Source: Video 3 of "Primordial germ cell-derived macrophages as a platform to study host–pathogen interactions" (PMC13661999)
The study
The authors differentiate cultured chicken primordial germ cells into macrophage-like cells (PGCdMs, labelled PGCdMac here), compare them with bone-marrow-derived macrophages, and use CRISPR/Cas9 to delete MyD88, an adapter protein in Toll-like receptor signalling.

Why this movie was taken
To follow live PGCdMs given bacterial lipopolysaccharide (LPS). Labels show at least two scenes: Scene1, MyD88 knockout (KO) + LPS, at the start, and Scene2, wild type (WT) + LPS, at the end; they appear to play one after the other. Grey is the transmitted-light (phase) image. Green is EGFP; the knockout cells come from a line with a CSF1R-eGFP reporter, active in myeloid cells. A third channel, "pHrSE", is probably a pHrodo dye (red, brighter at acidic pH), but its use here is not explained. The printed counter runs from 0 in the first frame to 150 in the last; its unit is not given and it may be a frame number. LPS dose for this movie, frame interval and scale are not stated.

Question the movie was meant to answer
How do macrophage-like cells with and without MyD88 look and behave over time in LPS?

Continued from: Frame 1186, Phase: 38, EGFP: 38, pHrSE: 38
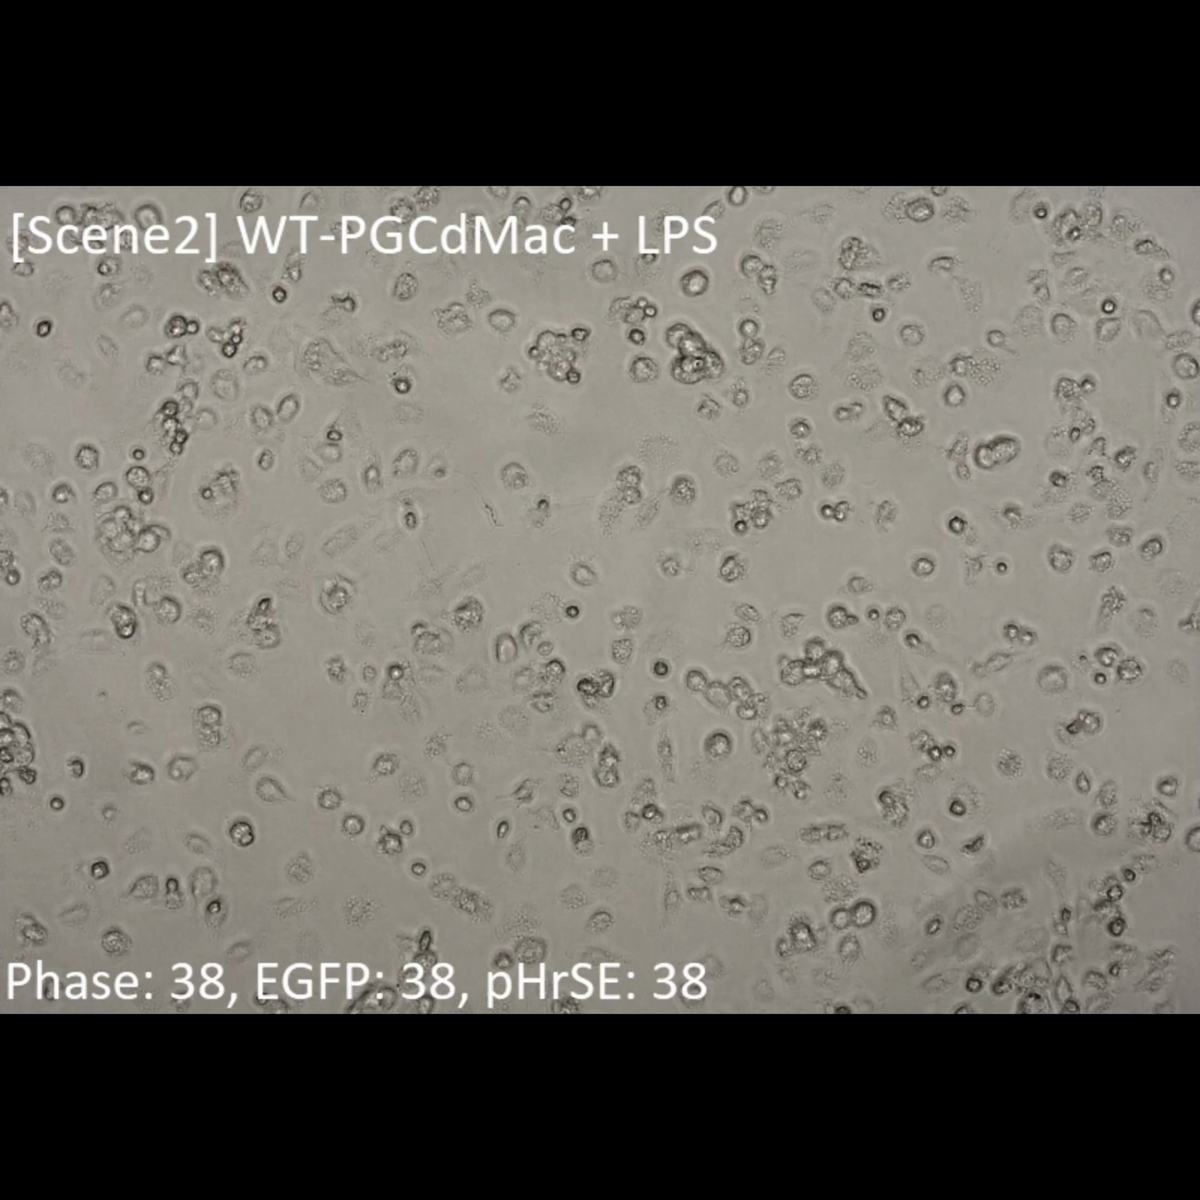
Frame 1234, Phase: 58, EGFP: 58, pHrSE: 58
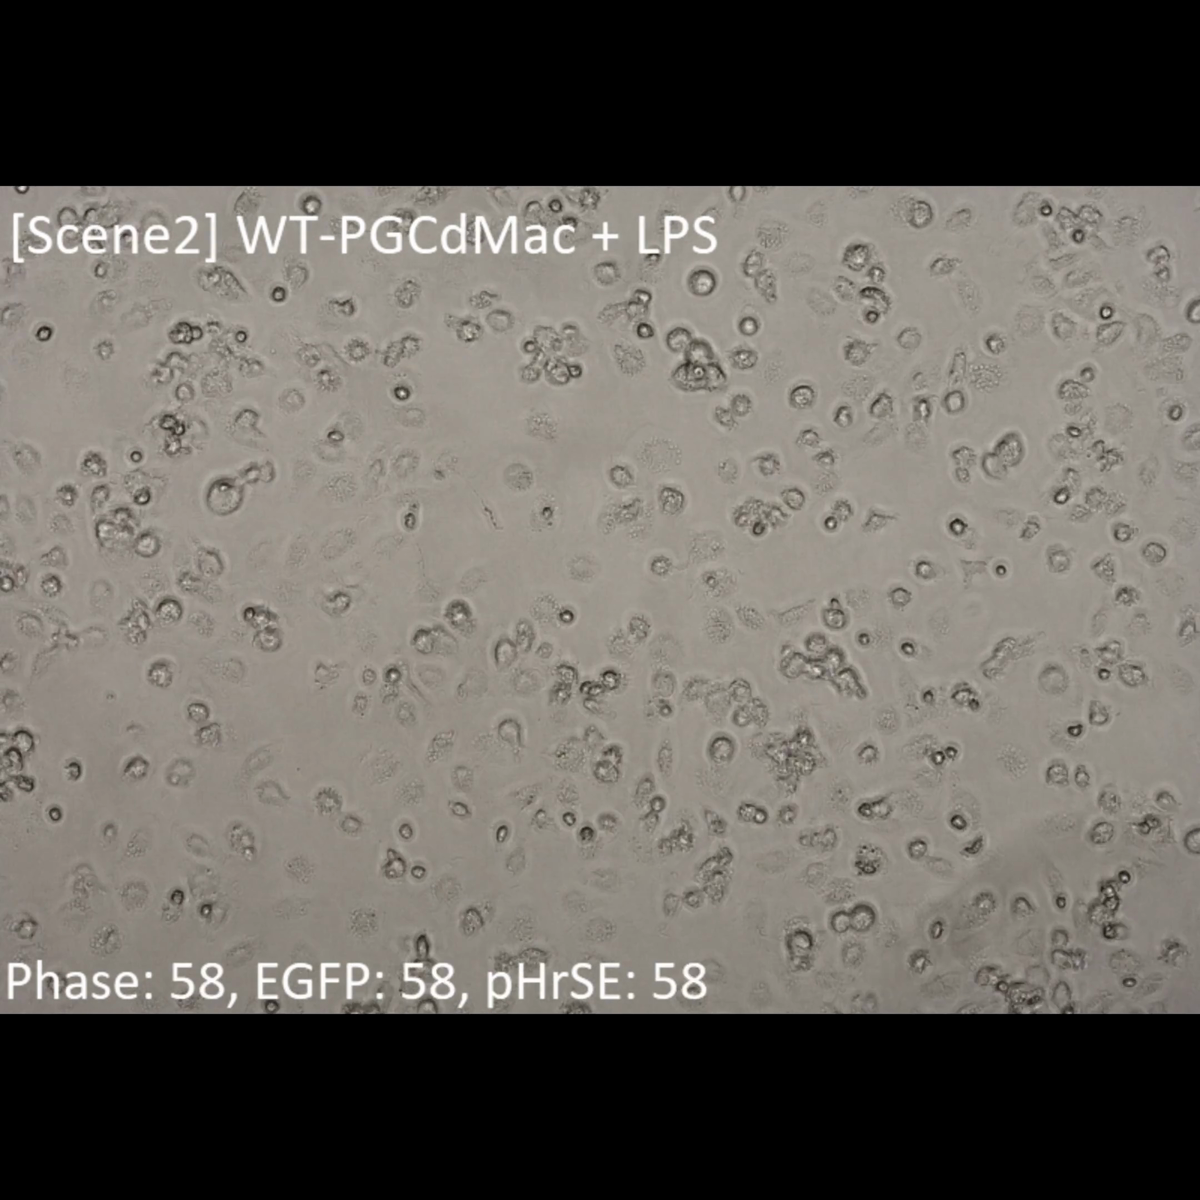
The second wild-type culture stays motile through the interval in which almost all knockout cells became compact, so the absence of a collapse is now seen in both wild-type fields. Macrophages again gather and separate at once: the compact clump near the top opens into a loose rosette by 58, while scattered cells toward the upper left draw into a granular cluster. Below the tapering group, a loose granular cluster tightens by about 43 and keeps a ruffled edge, yet the tapering group itself holds, so some contacts are much more stable than others.

Single cells also change. Near the centre, one small cell holds a thin, curved process from about 48 to 58, while a granular neighbour becomes low and pale, through spreading or early lysis. Toward the left, a broad, flat granular cell with a dense body on or in it gains a crisp edge at about 43, flattens again by 45 to 50, then draws in to a crisp, clear round body by 55. Small cells string out from its side from about 45. Because its outline shrinks as its rim sharpens, rounding up fits better than ballooning, and the reversal suggests a living cell changing height. No pHrSE signal is evident.

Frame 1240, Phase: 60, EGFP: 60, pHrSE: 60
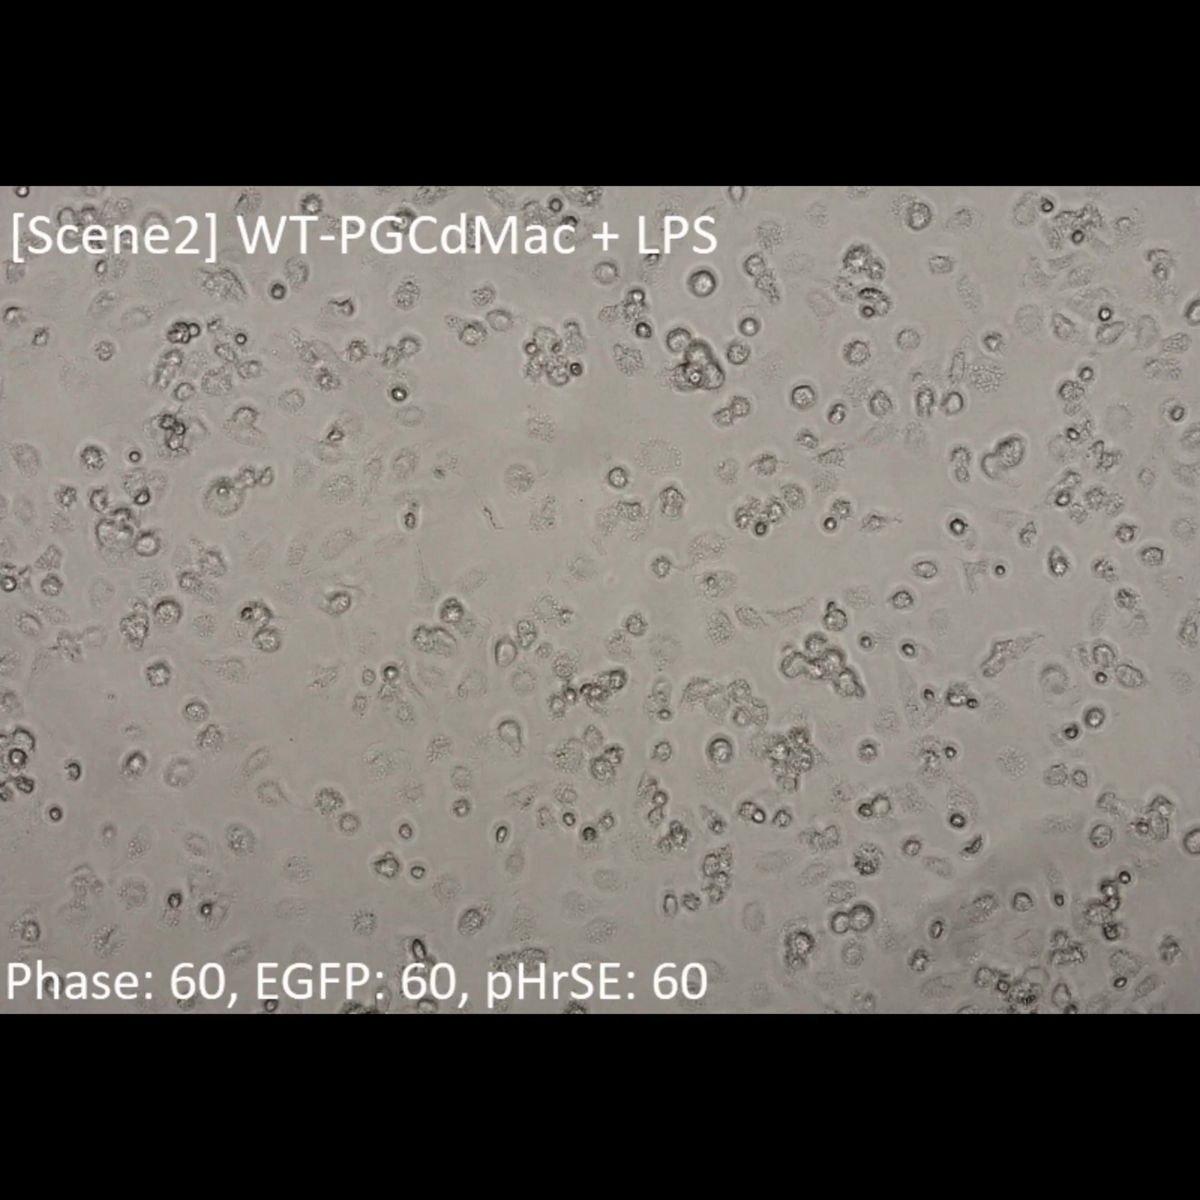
The second wild-type culture keeps exchanging contacts, and even this short step shows how quickly loose clumps can come apart. The granular cluster toward the upper left opens into separate cells, and the ruffled cluster below the tapering group loosens into distinct rounded members. The tapering group and the rosette near the top hold together, so their cell–cell adhesion is probably stronger or better anchored.

The large rounded cell toward the left loses its crisp rim and becomes paler but keeps its outline. It did the same at 45 to 50 and recovered, so flattening or a change of height is more likely than a leaking membrane. The string of small cells still reaches out from its side.

Near the centre, a small dark-centred cell becomes a low granular patch, by spreading or lysis. Below it, a dense body beside a pale granular cell largely disappears from view. Uptake by that macrophage is possible, but lysis or displacement would look similar, and no pHrSE signal supports acidified cargo.

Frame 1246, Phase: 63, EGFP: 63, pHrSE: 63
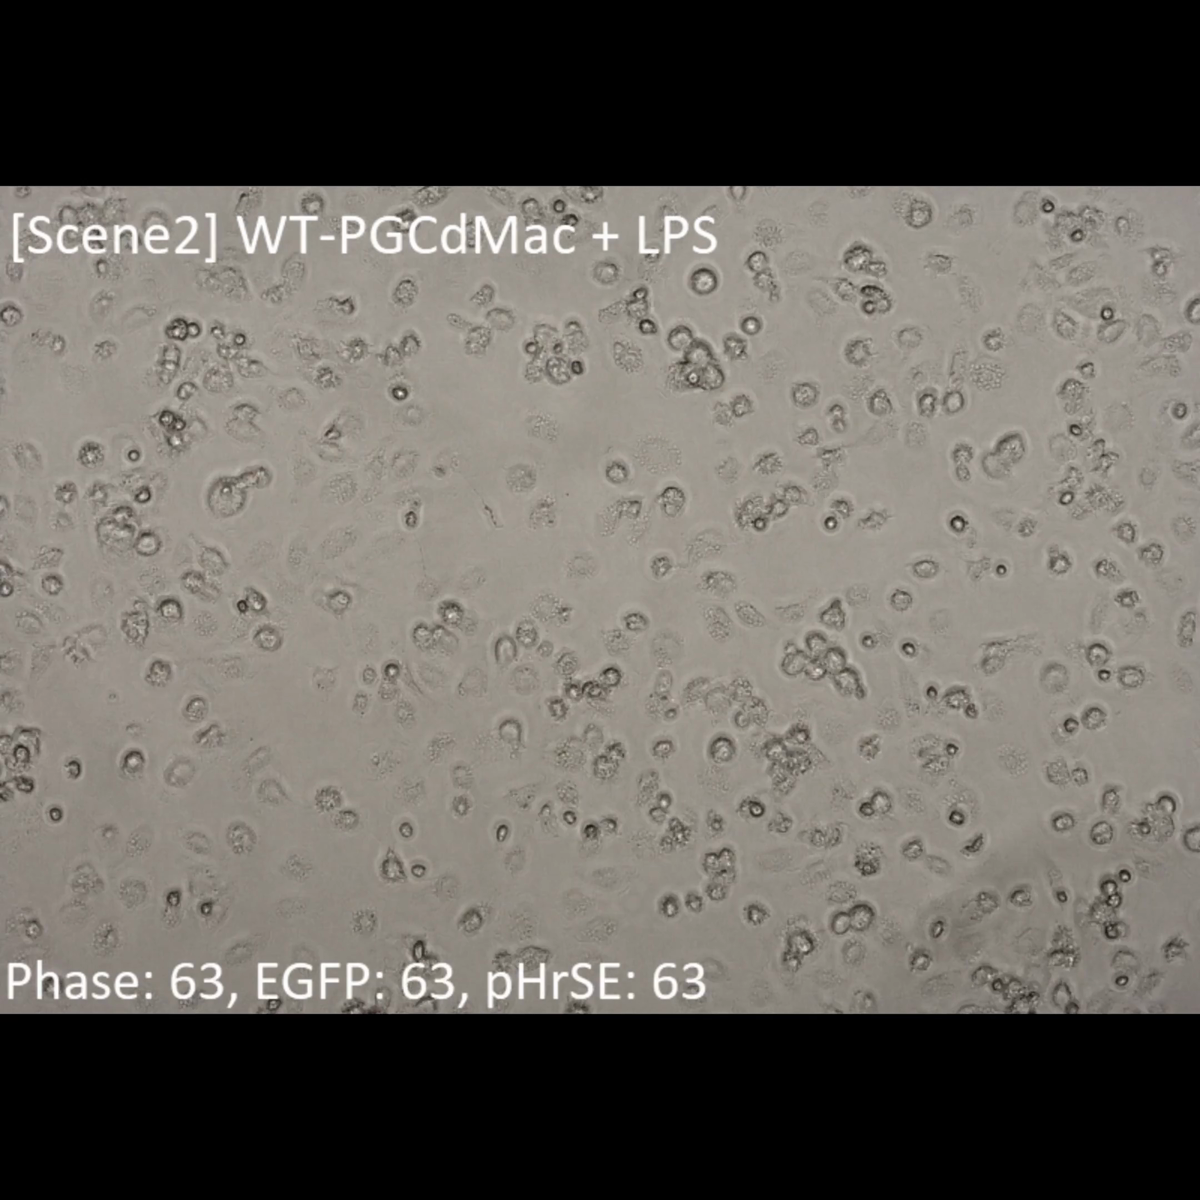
The second wild-type culture keeps crawling and changing partners, with no sign of collapse. Toward the left, a rounded cell parts from its neighbour below and moves up with a small dense body still against it. The macrophage may be holding a corpse or fragment, but nothing shows engulfment, and no pHrSE signal is evident. A granular column below the ruffled cluster shortens into a compact group, while the tapering group and the top rosette again hold.

The large rounded cell toward the left regains a clearer rim. This is its second recovery, so a reversible change in shape or height fits, and membrane failure does not. The small cells strung out from its side stay attached and bunch closer together; they could be adhering, joined by a thin process or merely overlapping, and phase contrast cannot separate these.

Right of the tapering group, one elongated granular cell becomes paler, by flattening or early lysis.

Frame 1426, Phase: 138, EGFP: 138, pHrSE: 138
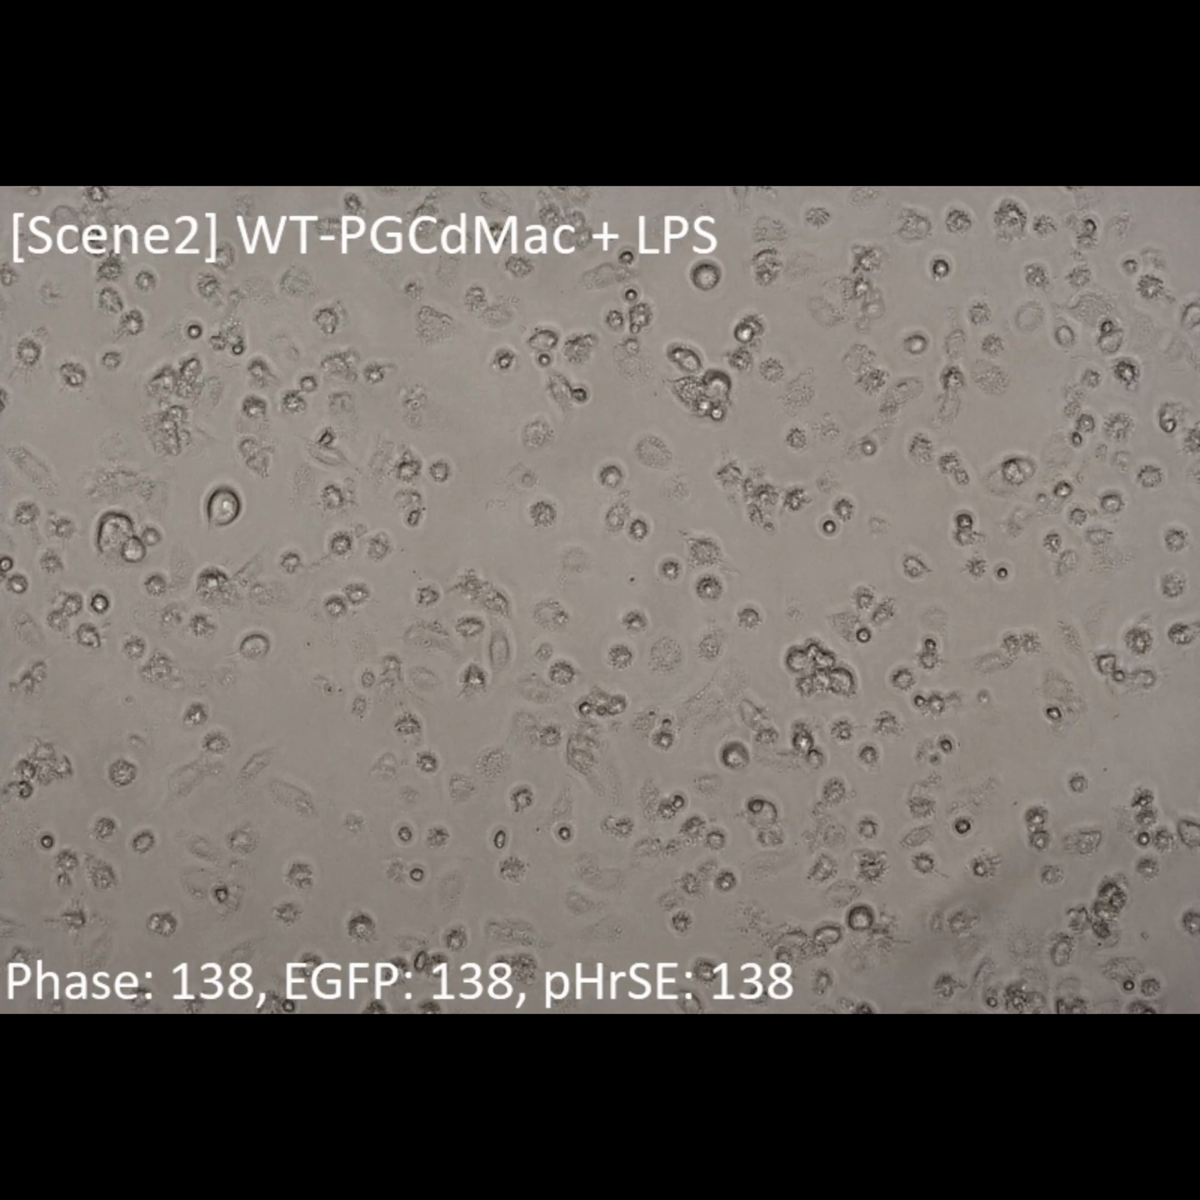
The second wild-type culture is still active through the stage when both knockout fields became inert, so both wild-type fields now avoid the collapse. It has slowed a good deal: fewer than a tenth of its cells now shift by more than about a fifth of a cell width in 5 counter units, against two-fifths at the start. This again fits MyD88-supported survival, with the same caveats about starting state and controls. Small granular macrophages disperse: the ruffled cluster below the tapering group tightens at 75, then breaks into separate cells by 88 to 100. Many cells are now compact with rough or spiky edges; their continued movement favours ruffles or short protrusions over terminal blebbing, though stress remains possible, and pale, flat patches are common between them.

The tapering group keeps its oblique form to about 113, then draws into a compact rosette by 125 to 138, probably through contraction of cells that stay adherent. The top rosette loosens and scatters, so I overestimated its adhesion at 60.

The large rounded cell toward the left loses its side string by about 90 to 100, has a crisp, thick rim to about 123 and is teardrop-shaped by 138, further evidence against rupture. Near the lower edge, a two-lobed pair holds together to about 120, then its larger member rounds up and parts from the smaller, so the two were touching cells. Several dense bodies remain uncleared, and no pHrSE signal is evident.

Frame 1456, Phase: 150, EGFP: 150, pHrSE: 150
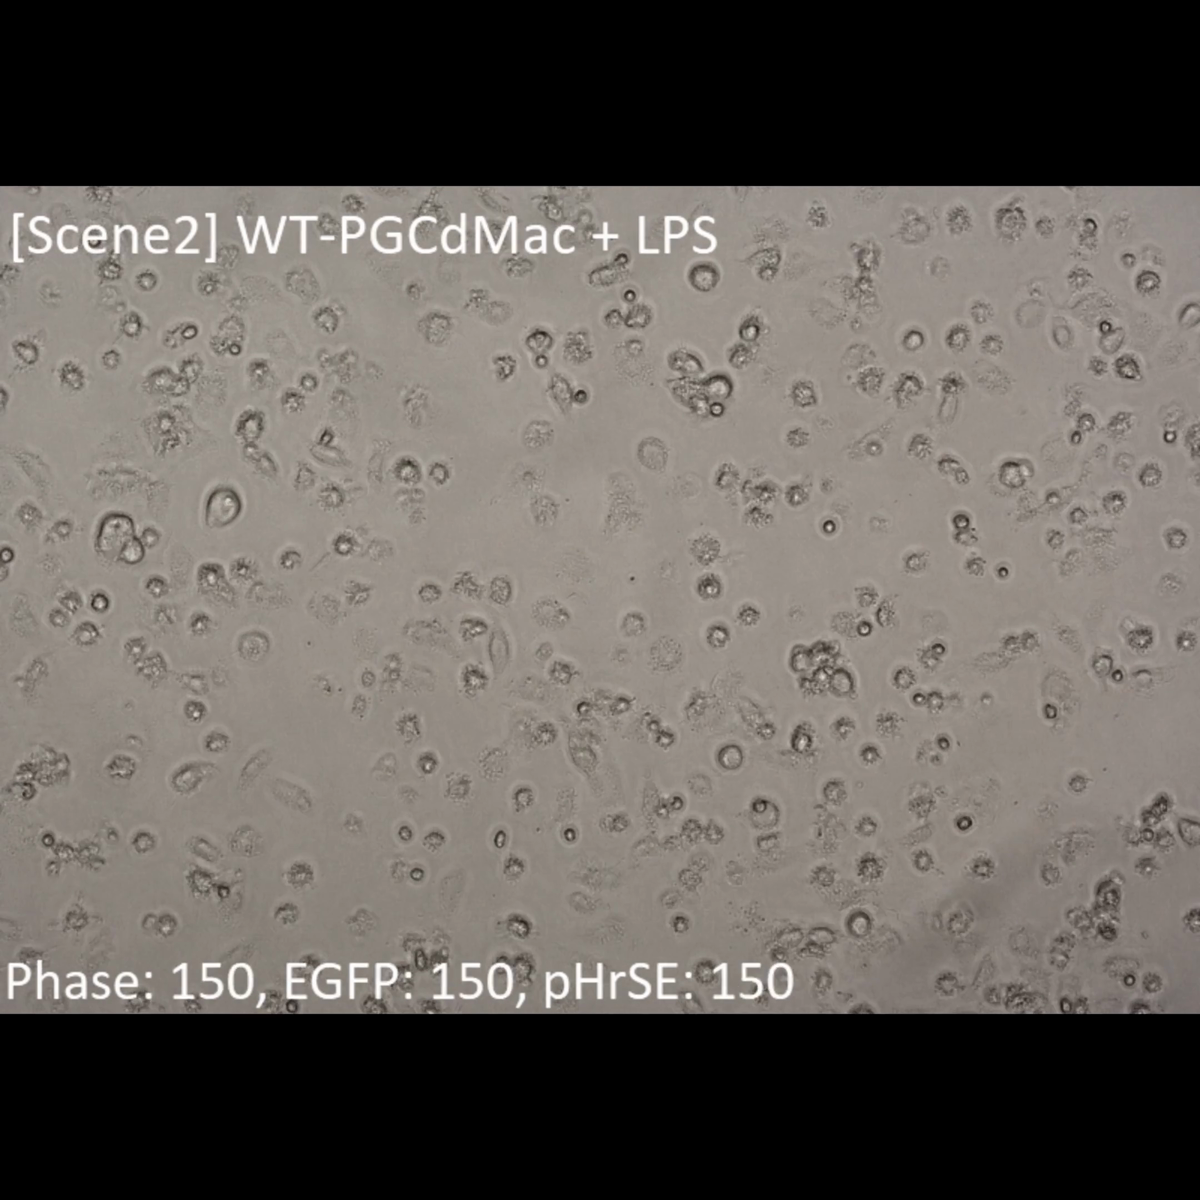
The second wild-type culture is still active when the run ends, so both wild-type fields finish without the knockout fields' terminal standstill, though much slower than they began. Toward the lower right, one short column of macrophages comes apart while cells in the column beside it gather into a dense, oblique cluster. At the lower left, granular cells line up against a dense body, but nothing shows them engulfing it. The rosette right of centre stays joined as its members shift, so these contacts hold while still allowing movement.

Near the centre, several compact cells become low, granular patches, through spreading or lysis, so scattered death remains possible. The large rounded cell toward the left keeps its teardrop shape and crisp outline.

Agreement between two fields strengthens the link between working MyD88 and survival in LPS, with motility that declines but does not stop. Different starting states, possible line differences and missing untreated controls still prevent a causal conclusion. No pHrSE signal demonstrates acidified uptake.

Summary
Macrophages sense LPS through TLR4, and MyD88 relays that signal to NF-κB, which drives inflammatory and survival genes. Four fields played in turn, two knockout and then two wild-type, each running from 0 to 150 in steps of 2.5, probably minutes.

Both knockout cultures began adherent and well spread, with CSF1R-eGFP on at varying levels. Their cells rounded up from about 30 and were nearly all compact by 45 to 48, still holding EGFP. Between about 58 and 85 most lost EGFP and their crisp rims, as expected if plasma membranes failed after rounding. By 113 to 150 the cultures were mostly inert remnants, with a few EGFP-bright bodies.

Both wild-type cultures began rounder and more clumped. Their cells kept forming and breaking contacts to 150, but slowed: the share moving noticeably in 5 counter units fell from a third or more to a tenth or less. Many became rough-edged and scattered cells turned pale, through flattening or lysis, but no culture-wide collapse occurred. No pHrSE signal appeared in any field; without labelled cargo that does not test uptake.

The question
Partly answered. In LPS, knockout cells round up together and die, whereas wild-type cells stay largely intact and slowly lose motility. Knockout frames at 0, 35, 85 and 150 show the collapse; wild-type frames at 38, 75, 105 and 150 show continued activity. Both fields of each genotype agree, though they may share a well.

Companion movies, labelled with pHrodo beads and no LPS, help. Knockout cells there began equally spread, took up beads into acidic compartments and kept EGFP to 150; more of them rounded late, mainly after about 100. So imaging alone does not explain death by 85, loss of MyD88 does not itself abolish uptake, and the early collapse goes with the LPS condition. Wild-type cells also began rounded there, so LPS did not cause that starting state.

This is still not proof. There are no untreated cultures without beads, wells may differ, the starting states differ, and the knockout line also carries a reporter. Without EGFP in wild-type cells, membrane failure was judged differently in the two genotypes. No LPS plus knockout comparison here reports inflammatory signalling.

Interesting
1. Knockout cells rounded about 45 counter units before losing EGFP, on nearly the same schedule in both fields. Chickens are thought to lack a working TRAM–TRIF branch [PMC7601408], so LPS killing cells without MyD88 would be unexpected; an LPS-preparation effect or a difference between wells could also explain it. I am confident of the sequence, but not the mechanism. Image caspase and membrane-integrity dyes with and without LPS, adding caspase inhibitors and a MyD88-rescue line.

2. Wild-type cells exchanged contacts throughout while slowing and roughening, and some clumps lasted far longer than others. LPS, MyD88 or gradual culture stress may tune adhesion and motility. I am confident of the behaviour and unsure of its cause. Track density-matched cells of both genotypes, with and without LPS, and block integrins.

3. In the first wild-type field one cell ballooned at about 25, lost its wall by 90 and ended as a low oval; another ballooned around a dense body from 125 and shrank to a crisp sphere. In the second field a flat cell rounded, flattened and rounded again. Blisters, giant vacuoles or corpse engulfment could explain the balloons, and changes in height the last. I am fairly sure of the shapes. Use membrane, nuclear and fluid-uptake dyes with three-dimensional imaging.

